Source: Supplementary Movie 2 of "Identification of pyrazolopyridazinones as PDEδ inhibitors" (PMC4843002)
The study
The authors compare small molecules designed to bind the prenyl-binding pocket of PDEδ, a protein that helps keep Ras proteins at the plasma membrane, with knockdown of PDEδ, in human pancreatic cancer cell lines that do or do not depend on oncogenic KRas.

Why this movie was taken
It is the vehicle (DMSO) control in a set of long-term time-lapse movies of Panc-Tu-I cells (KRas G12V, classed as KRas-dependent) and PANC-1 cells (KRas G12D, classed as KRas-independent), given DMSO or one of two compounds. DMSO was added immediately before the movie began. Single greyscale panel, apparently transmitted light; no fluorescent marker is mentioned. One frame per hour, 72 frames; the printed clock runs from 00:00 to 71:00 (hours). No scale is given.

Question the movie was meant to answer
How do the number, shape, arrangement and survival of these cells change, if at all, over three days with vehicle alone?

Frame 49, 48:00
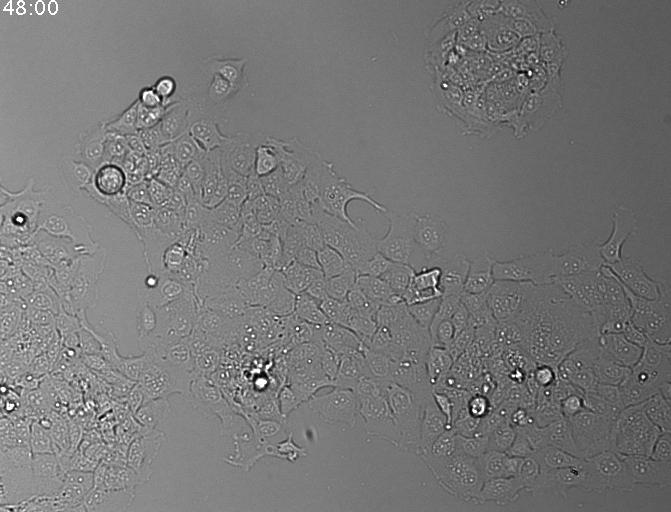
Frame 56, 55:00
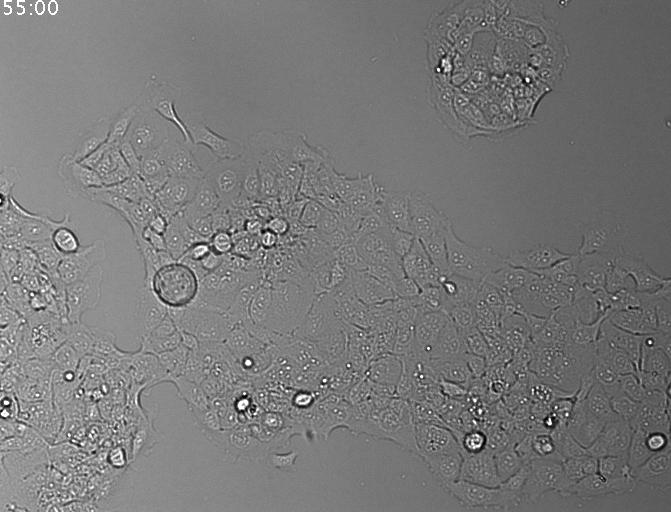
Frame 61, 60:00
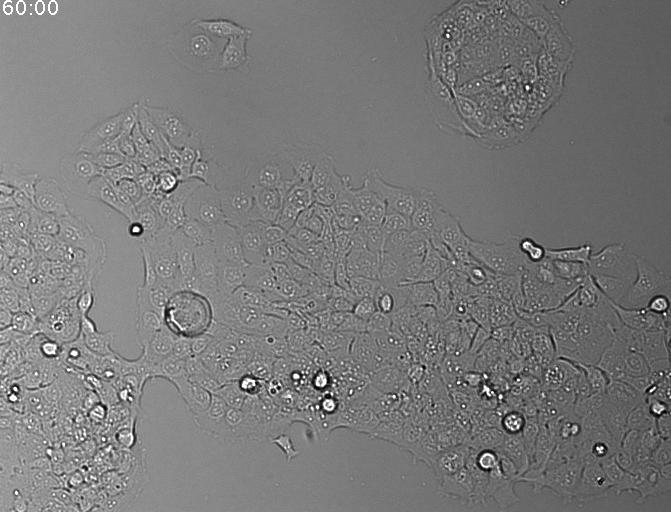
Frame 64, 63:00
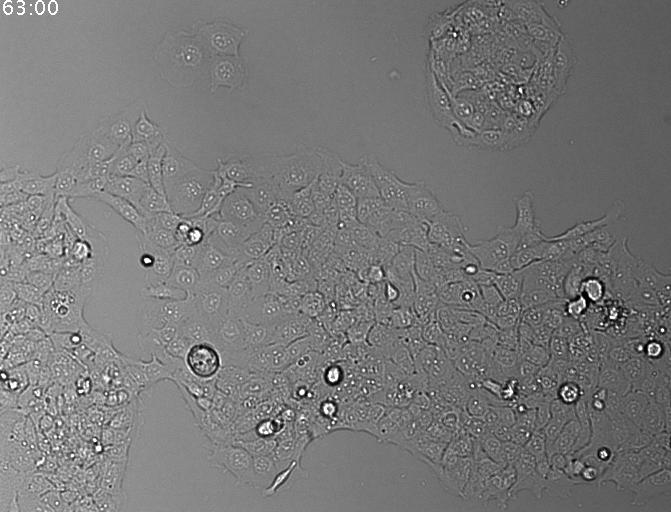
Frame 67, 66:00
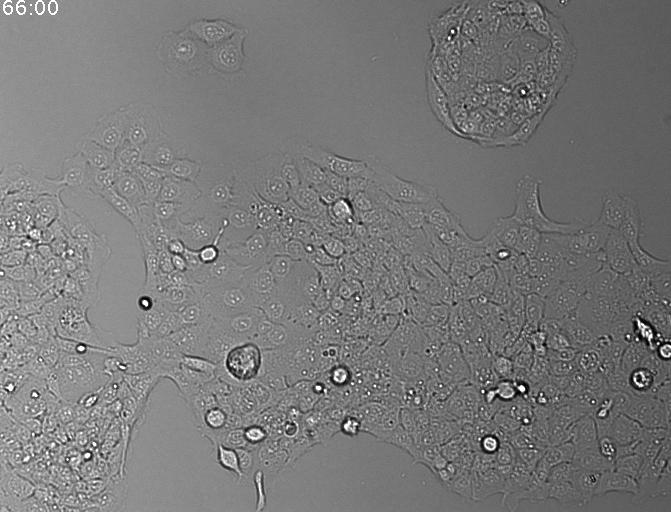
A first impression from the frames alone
A rosette of vacuoles persists for about 20 hours, and one swells then disappears. Seen: from about 50:00, one place in the sheet holds a tight cluster of clear, dark-rimmed vesicles that stays recognisable to 71:00. One vesicle is clearly enlarged around 58:00-63:00, and by 64:00 the cluster again looks like small vesicles only. The place stays flat, without visible mitotic rounding. Inference: one cell with enlarging endosomes, macropinosomes or lysosomes that fuse and discharge; a smaller relative of the giant sphere is possible. Known: mutant Ras can raise macropinocytosis. The notes do not mention this cell.

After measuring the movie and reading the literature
A vacuole cluster where one swells, then vanishes
In one vehicle-treated pancreatic cancer cell, a long-lasting cluster of vesicles, probably fluid-filled, includes one that enlarges over a few hours and is no longer visible an hour later.

What cannot be tested comes first. There is no marker and only one frame an hour, so the kind of compartment, fusion, discharge and any link to mutant KRas remain inference. A null test for the vacuole track failed its positive control.

What is seen is this. One cell in the left-hand sheet of vehicle-treated Panc-Tu-I cells holds a tight cluster of vesicles, recognisable from frames 48-50 and followed by eye to frame 72 as the flat cell moves towards the gap. It neither rounds nor dies by then. The vesicles have dark lumens and bright halos, unlike the bright granules next door, which suggests fluid; the largest also has a bright centre, which does not fit a simple clear vacuole.

One vesicle at the lower edge enlarges. A ring template fits best at 3.5 px radius in frames 50-60, 4.0 at 61-62 and 4.5 at 63-64, and at frame 65 the match at that size drops from 0.71 to 0.29. The filled area at one threshold rises from 12-23 px2 in frames 50-56 to 45-46 in 62-64 and falls to 21. That curve dips at frame 60, and a looser threshold gives large areas as early as frames 52-54 and a smaller fall at 65. The firm part is the growth over frames 60-64 and the loss at 65, which agrees with the first reader. Sheet focus changes by about 9%, but this one vesicle could still have left the focal plane.

A second vesicle may do the same over frames 67-71. Its area peak is smaller and two-lobed, so a cycle is not shown. Of two clusters followed, one shows swelling and loss; the other, with smaller vesicles, does not.

The most likely explanation is swollen endocytic compartments, one lost by fission, shrinkage or discharge. Digestion of a dead neighbour is the main rival. Because most cells of the same line lack such a cluster, mutant KRas is not a sufficient cause.

Of five other movies, clusters are clear in one, Panc-Tu-I with Deltazinone 1, before the colony shrinks. No single vacuole was followed there.

The source text uses the movies for cell death only. Figure 3 was viewed, and the supplement was searched by keyword but its figures were not viewed. The nearest paper opened describes drug-induced endolysosomal swelling and its reversal by fission (PMC10803372). What is left is one unmarked example in a vehicle control: a small case of known behaviour.

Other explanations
1. Remains of a dead neighbour being digested in a phagolysosome (about 18%). For: dead and rounded cells nearby; bright content in the largest vesicle. Against: no engulfment seen. Not tested.
2. Stressed or senescent cell with vacuolar degeneration (about 9%). For: resembles s6 cells. Against: still flat at frame 72, though the movie ends there.
3. Lipid droplets or debris on the sheet (about 6%). For: debris also shows dark rims with bright centres. Against: halo polarity, movement with the cell, growth then loss. No stain.
4. Apparent loss from a vesicle leaving the focal plane or from overlapping vesicles (about 7%). Against: sheet focus changes little and the rest of the cluster stays visible. Movement of that one vesicle out of plane cannot be excluded.
5. A small relative of the giant sphere: no link seen.

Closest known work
Nearest opened: PMC10803372 (passages): swelling of late endosomes/lysosomes and dissolution of vacuoles by fission. Same: enlarged vacuoles that go away. Differs: drug-induced and after drug removal. Left as new: one example in one vehicle-treated Panc-Tu-I cell, without a compartment marker.
PMC4329815 (passages): review of Ras- and drug-induced clear macropinosome vacuoles that coalesce. Differs: induced, extreme, ends in death.
PMC11542918 (passages): vacuoles fuse into a giant one in detached, latrunculin-treated cells and break up on re-attachment. Differs: suspension and actin drug.
PMC5833846 (passages): Deltarasin and autophagy; no vacuole swelling found.
Not opened, abstracts only: PMC6023832 and PMC7469629, acinar-cell endocytic vacuoles that rupture or exocytose; PMC7948989, macropinocytic vacuoles in senescent cells.

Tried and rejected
Texture tracking lost the cluster after frame 60. Radial profiles locked on dark spots and gave no growth curve. The dark-spot-cluster detector did not rank the rosette above ordinary texture, with equal or higher scores elsewhere: it gives no support. The whole-frame ring detector, every fourth frame, found the vacuole at frame 64 and another isolated ring at frame 44 in the main movie, one each in s6 and s4, none in s1; hits in s5 and s3 not inspected; it misses crowded vacuoles, so prevalence is not measured. The null test with bright-pixel mask is discarded because it also masked the rosette: positive control failed, so there is no valid false-positive rate for the single-vacuole track. The dark-pixel index in a check (s6 about 1.5% to 3.0%, main 1.2-1.5%) is confounded by colony contraction.

